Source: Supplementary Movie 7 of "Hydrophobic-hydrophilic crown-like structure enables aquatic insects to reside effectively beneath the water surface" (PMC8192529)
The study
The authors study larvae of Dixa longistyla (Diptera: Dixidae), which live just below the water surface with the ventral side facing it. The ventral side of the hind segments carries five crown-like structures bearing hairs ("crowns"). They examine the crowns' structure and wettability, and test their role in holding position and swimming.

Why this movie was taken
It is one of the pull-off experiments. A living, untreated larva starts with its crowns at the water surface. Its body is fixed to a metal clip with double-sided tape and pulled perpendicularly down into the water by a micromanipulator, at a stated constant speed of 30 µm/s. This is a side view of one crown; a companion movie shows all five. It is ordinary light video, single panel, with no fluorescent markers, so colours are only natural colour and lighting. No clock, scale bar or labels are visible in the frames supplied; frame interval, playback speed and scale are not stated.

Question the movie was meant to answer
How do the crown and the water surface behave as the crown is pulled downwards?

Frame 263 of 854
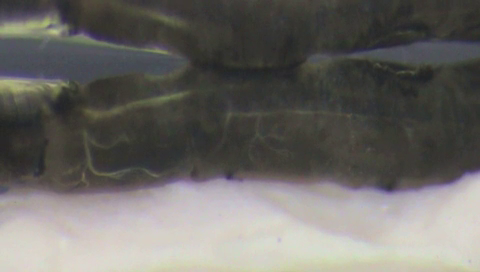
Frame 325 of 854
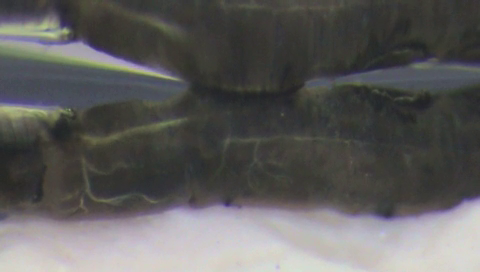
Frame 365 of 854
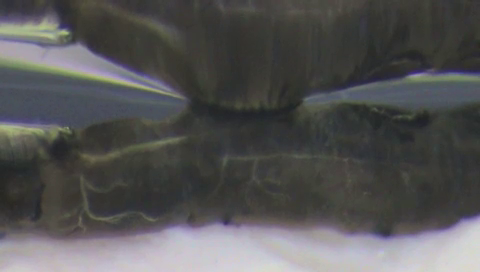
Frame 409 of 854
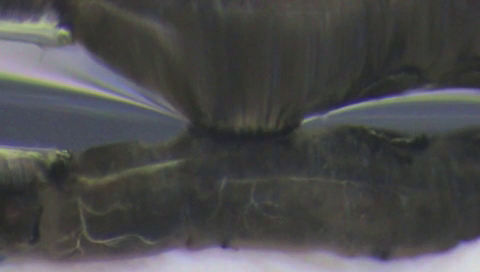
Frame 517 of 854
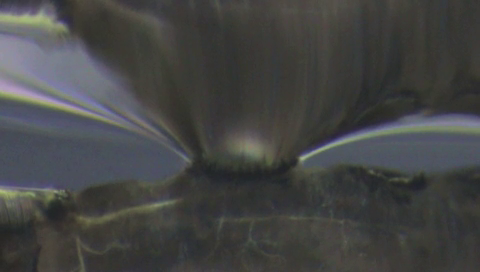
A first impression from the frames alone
Crown stays pinned while pulled down by more than its own length, holding an open air-filled dimple. The crown's contact zone sinks with the tracheae and trunk for about one and a half crown lengths in the view (if the camera is fixed), while the mouth stays open at or near the fringe and the cuticle just outside stays under water. Surface tension on a steepening meniscus is known to pull upward on a pinned edge. The inference is that the fringe is a sharp wettability border that lets a very small structure bear load over a long travel.

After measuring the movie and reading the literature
Larva's crown drags water surface down before release
In the one single-crown pull filmed, the hairy rim of a meniscus midge larva's crown kept hold of the water surface for more than the crown's own length before letting go, as the source paper itself shows in Figure 5b and attributes to water-repellent hair tips.

Two tests that the reader's inference needs are missing: no force was recorded, and no crown without its fringe, or made wettable, was pulled off. The cause is therefore untested in these movies. What follows is one larva, one crown and one release.

Dixa larvae hang from the water surface by five small hairy crowns. Here a larva fixed to a clip is pulled down while its hindmost crown holds the surface. Body landmarks sink together, by 170 px from first loading to release. The attached fringe is about 118 px long, so travel is 1.44 crown lengths, or 1.26 within the stated frames. With the scale bar of Fig 5b this is about 380 um, near the 360 um expected from 30 um/s for 12 s, although the image speed was uneven. Relative to the body, the contact narrows by 6% at the fringe and 17% slightly above it, as hairs lean inward. 'Pinned' is nearly, not perfectly, right. The water surface beside the crown steepens from about 15 to 35 degrees. At release the body jumps down by about 7 um in the two patches that could be followed, from which I infer that the surface had been pulling it up. The final sequence is a slow replay.

Movie 6, with five crowns, shows the same drawn-down surface in its one release, tail end letting go first.

Ordinary capillary holding at the crown's edge is the best explanation, about 85%. A textbook estimate for a small disc gives the right order of depth but not a close match: about 245-267 um at the measured 35 degrees, against an observed 330-390 um. Scale, free-surface position and crown shape are all uncertain, so this check neither proves nor overturns the explanation.

The finding is in the source paper. Fig 5b is this movie; the text says the surface curved down with the crowns and that the peripheral hair tips repelled it most. Fig 2 measures the wettability border: 150 and 110 degrees on the hair tips, 50 degrees on the cuticle outside. The discussion names the crown an adhesive disc.

The reader's inference is only partly supported. The border exists and load is likely borne, but the paper's hydrophilic rings still reached 2.8 mm against 3.4 mm for hydrophobic ones, so edge shape may supply most of the travel.

What is left as new is small: tracked narrowing, steepening and recoil for a single event, all expected.

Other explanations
1) Edge shape, not water repellency, supplies most of the travel: not excluded, and the paper's ring models lean this way. Hydrophilic rings still reached 2.8 mm against 3.4 mm for hydrophobic. About 40% that shape dominates in the larva; this is compatible with capillary holding and counts against the reader's stronger inference.
2) Contact line slides across the crown: for, 6-17% narrowing and late tail-side disturbance; against, no sweep and near-constant fringe width. About 10% as the main behaviour.
3) Camera or focus movement exaggerates travel: against, three patches agree, scale matches 30 um/s x 12 s, top-of-frame profile similar; for, uneven image speed. About 4%.
4) Trapped air bubble as a float: against, the paper sees air only at tip contacts, no bubble evident after release. About 2%.
5) Active holding by the living larva: no body movement apart from the pull was noticed; not formally tested.

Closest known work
Nearest: PMC8192529 (opened, source paper): same movie, same dip, same explanation. Left as new: only tracked contact width, meniscus angle and recoil for one event, all expected.
PMC5316934 (passages read): mosquito siphon lobes held by surface tension, in contact to about 147 um depth; same kind of hold, but the lobes close and the animal dives by itself.
PMC4763244 (passages read): floating liquid marbles held by the vertical part of surface tension; same physics, not an animal.
PMC12856891 (abstract only): pinning in stretched capillary bridges. Searches gave no other study of dixid crowns pulled off water.

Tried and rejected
Frames 717-815 as a second pull: rejected, body position matches the last attached frames, a slowed replay. Tracheal patch to frame 669: rejected, it left the frame and correlation collapsed. Tail-side slip from a bright spot: position jumped between frames, not used. Free surface by mirror symmetry: axis drifted 40 to 31 px, so only a range is given. Close agreement of depth with the disc formula: withdrawn, it relied on an eye-read angle; at the measured 35 deg the formula falls short. Strictly constant 30 um/s: not seen in image speed, though the average agrees.

